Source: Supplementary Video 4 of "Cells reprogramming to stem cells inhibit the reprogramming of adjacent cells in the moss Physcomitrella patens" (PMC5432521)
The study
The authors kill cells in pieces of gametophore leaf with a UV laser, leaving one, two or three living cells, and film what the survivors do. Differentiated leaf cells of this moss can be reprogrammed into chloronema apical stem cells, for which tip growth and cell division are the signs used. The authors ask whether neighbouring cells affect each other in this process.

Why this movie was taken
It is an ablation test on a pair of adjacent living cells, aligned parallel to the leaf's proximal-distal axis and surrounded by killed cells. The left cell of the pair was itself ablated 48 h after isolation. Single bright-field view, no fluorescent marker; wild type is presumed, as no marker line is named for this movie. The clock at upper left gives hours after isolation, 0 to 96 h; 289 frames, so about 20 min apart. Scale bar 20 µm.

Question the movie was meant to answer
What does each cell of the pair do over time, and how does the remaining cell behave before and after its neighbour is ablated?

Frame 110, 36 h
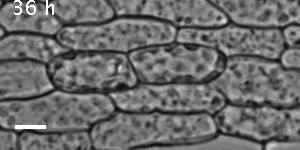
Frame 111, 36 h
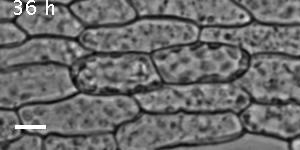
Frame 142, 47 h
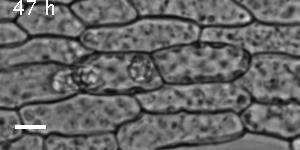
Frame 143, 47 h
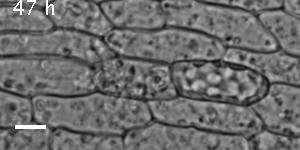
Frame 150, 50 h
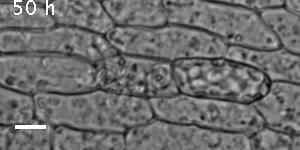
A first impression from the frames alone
Chloroplasts largely leave the wall facing the living partner bare, and the right cell lines that wall after the partner dies. Seen: from about 30 to 47 h the right cell lines both side walls and its free end with edge-on chloroplasts, and the left cell also lines its side walls and free end, yet the shared wall stays a mostly thin, unlined boundary. All the lined walls face dead cells. After the partner is killed, elongated bodies lie along the right cell's side of the shared wall (first about 49 h, with a dark body in its lower corner from about 52 h), and the whole wall is lined by about 82 to 85 h. Known: chloroplast positions depend on light and, in some plants, on which walls touch neighbouring cells. Inference: chloroplast placement may report contact with a living neighbour, and could mark the polarity that later places the outgrowth at the free end. The focus change at ablation and the wall's slant weaken the before/after comparison.

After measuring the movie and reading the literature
Moss chloroplasts leave a living partner's wall bare
In one filmed pair of living moss leaf cells surrounded by dead ones, chloroplasts lined walls facing dead cells but left the wall between the two almost bare, and after one cell was killed the survivor lined that wall too; the cause is untested.

Two living leaf cells sit end to end among killed cells. The first reader noticed chloroplasts on walls facing dead cells but not on the wall between the pair, and that the survivor lined that wall once its partner was killed. The filling rests on one ablation; no sham-handled pair, z-stack or second ablation was available.

In this movie the observation holds. A band just inside each wall was scored after registering frames. From 30 to 47 h the right cell's shared wall was 5-8% dark, against 33-42% at its free end, a transverse wall of similar length. In the four hours after ablation it rose to 38%, then to 67% by 82-86 h. The other walls rose by 8-14 points at the ablation. Mean brightness is less clear at that moment: the bottom wall darkened almost as much, so focus accounts for part of the step. Over the next hours separate bodies appear, clear from about 52 h and covering the wall by about 80-85 h. The shared wall was bare from the start; before ablation it is mainly other walls that fill.

Across four filmed pairs, seven cell faces could be compared with the same cell's free end. The shared wall was clearly barer in three (both cells here, the right cell of Video 5), slightly in one, in the expected direction on a poor measure in two (Video 6), and not in one (Video 7). Video 6 was even reversed early in one cell. Fig. 3b shows bodies lost from a shared end wall between 0 and 48 h, but Fig. 3c, a side-by-side pair, keeps bodies along its long shared wall. A living neighbour does not generally keep chloroplasts away; at most this applies to end-to-end pairs.

The likeliest explanation is that a living or dead neighbour changes where chloroplasts settle on the transverse wall. How is untested. The wall bulged after ablation and the first clear body lay in its corner, so pressure and shape are a serious rival to a contact signal. Chance is another, since only a few chloroplasts fit here and they stay put for hours. The suggestion that lining marks the future outgrowth fails: the old shared wall was then as lined as the free end that grew.

The paper does not discuss chloroplast position in the passages read, although Fig. 3j prints these frames. The nearest work opened concerns chloroplasts moving to side walls in the cold or dark. What is left as new is one wall filling after its neighbour was killed. Repeated ablations with chlorophyll z-stacks, in both pair orientations, would settle it.

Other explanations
1. Turgor and wall shape (about 25%; may be the route by which a dead neighbour acts). A wall between two turgid cells stays flat; one facing a dead cell bulges. For: the shared wall turned convex after ablation and its first clear body sat in the lower corner. Against: the nearly straight bottom wall was lined before ablation (.35-.44).

2. Focus, refraction or wall tilt (about 15% as main cause). For: the focus changes at frame 143 and all walls score darker; mean brightness of the bottom wall falls nearly as much as the shared wall. Against: occupancy rises two to four times more on the shared wall, the rise continues for 38 h at one camera position, and discrete bodies are seen.

3. Chance with few chloroplasts per wall (about 15%). For: two to four sites, positions persist for hours, frames not independent, one ablation, 3 of 7 faces clear. Against: recurrence in Video 5 and Fig. 3b.

4. Short transverse walls are always poor in chloroplasts. Against: the free transverse end in Video 4 is lined and end walls carry chloroplasts in single cells. Still open in part because Fig. 3c's long shared wall is lined.

5. Ageing or reprogramming of the survivor. For: top, end and shared walls all rise late. Against as sole cause: does not explain the earlier bareness.

6. Local light redistribution by living or dead neighbours under about 20 µmol white light. Not testable here.

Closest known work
Nearest opened: PMC5045877 (passages), Marchantia cold positioning, citing Senn 1908 for Funaria and dark positioning in Marchantia and Adiantum. Same: chloroplasts choose between periclinal and anticlinal walls under environmental cues in bryophytes and ferns. Differs: cues are light and cold; anticlinal walls were not split by living or dead neighbour in the passages read.

PMC5432521 (source, passages): same cells and ablation; silent on chloroplast placement in passages read.

PMC6511839 (passages): Physcomitrella leaf-cell reprogramming; pair inhibition, not chloroplast placement.

PMC9851327, PMC7898150 (abstracts): mesophyll chloroplast surface facing airspace; static, no dead neighbour.

PMC4315572 (abstract): lead moves Lemna chloroplasts to anticlinal walls; stress alone can do this, no neighbour test.

From memory, not opened: Senn's classes of position by adjoining walls, and dark positioning in fern prothalli; leads only. Left as new: one filmed case of a wall filling after its living neighbour is killed. Seven searches found no such report, but older work was not reachable.

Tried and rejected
- Video 6 bright-spot occupancy: the wall is itself a bright double line, so the score is contaminated. Last third: left shared .33 against end .51, right .26 against .38; but right first third reversed (.21 against .15).
- Video 7: dark score barely separates any wall (.00-.14), left shared equals left end; the right cell's basal half is emptied altogether, so its zero on the shared wall is not evidence.
- Single-cell Video 2: focus jump at frame 52, read by eye only. Video 3 not opened (five-movie limit).
- Lining as a marker of outgrowth site: rejected.
- Duplicate frames: none.

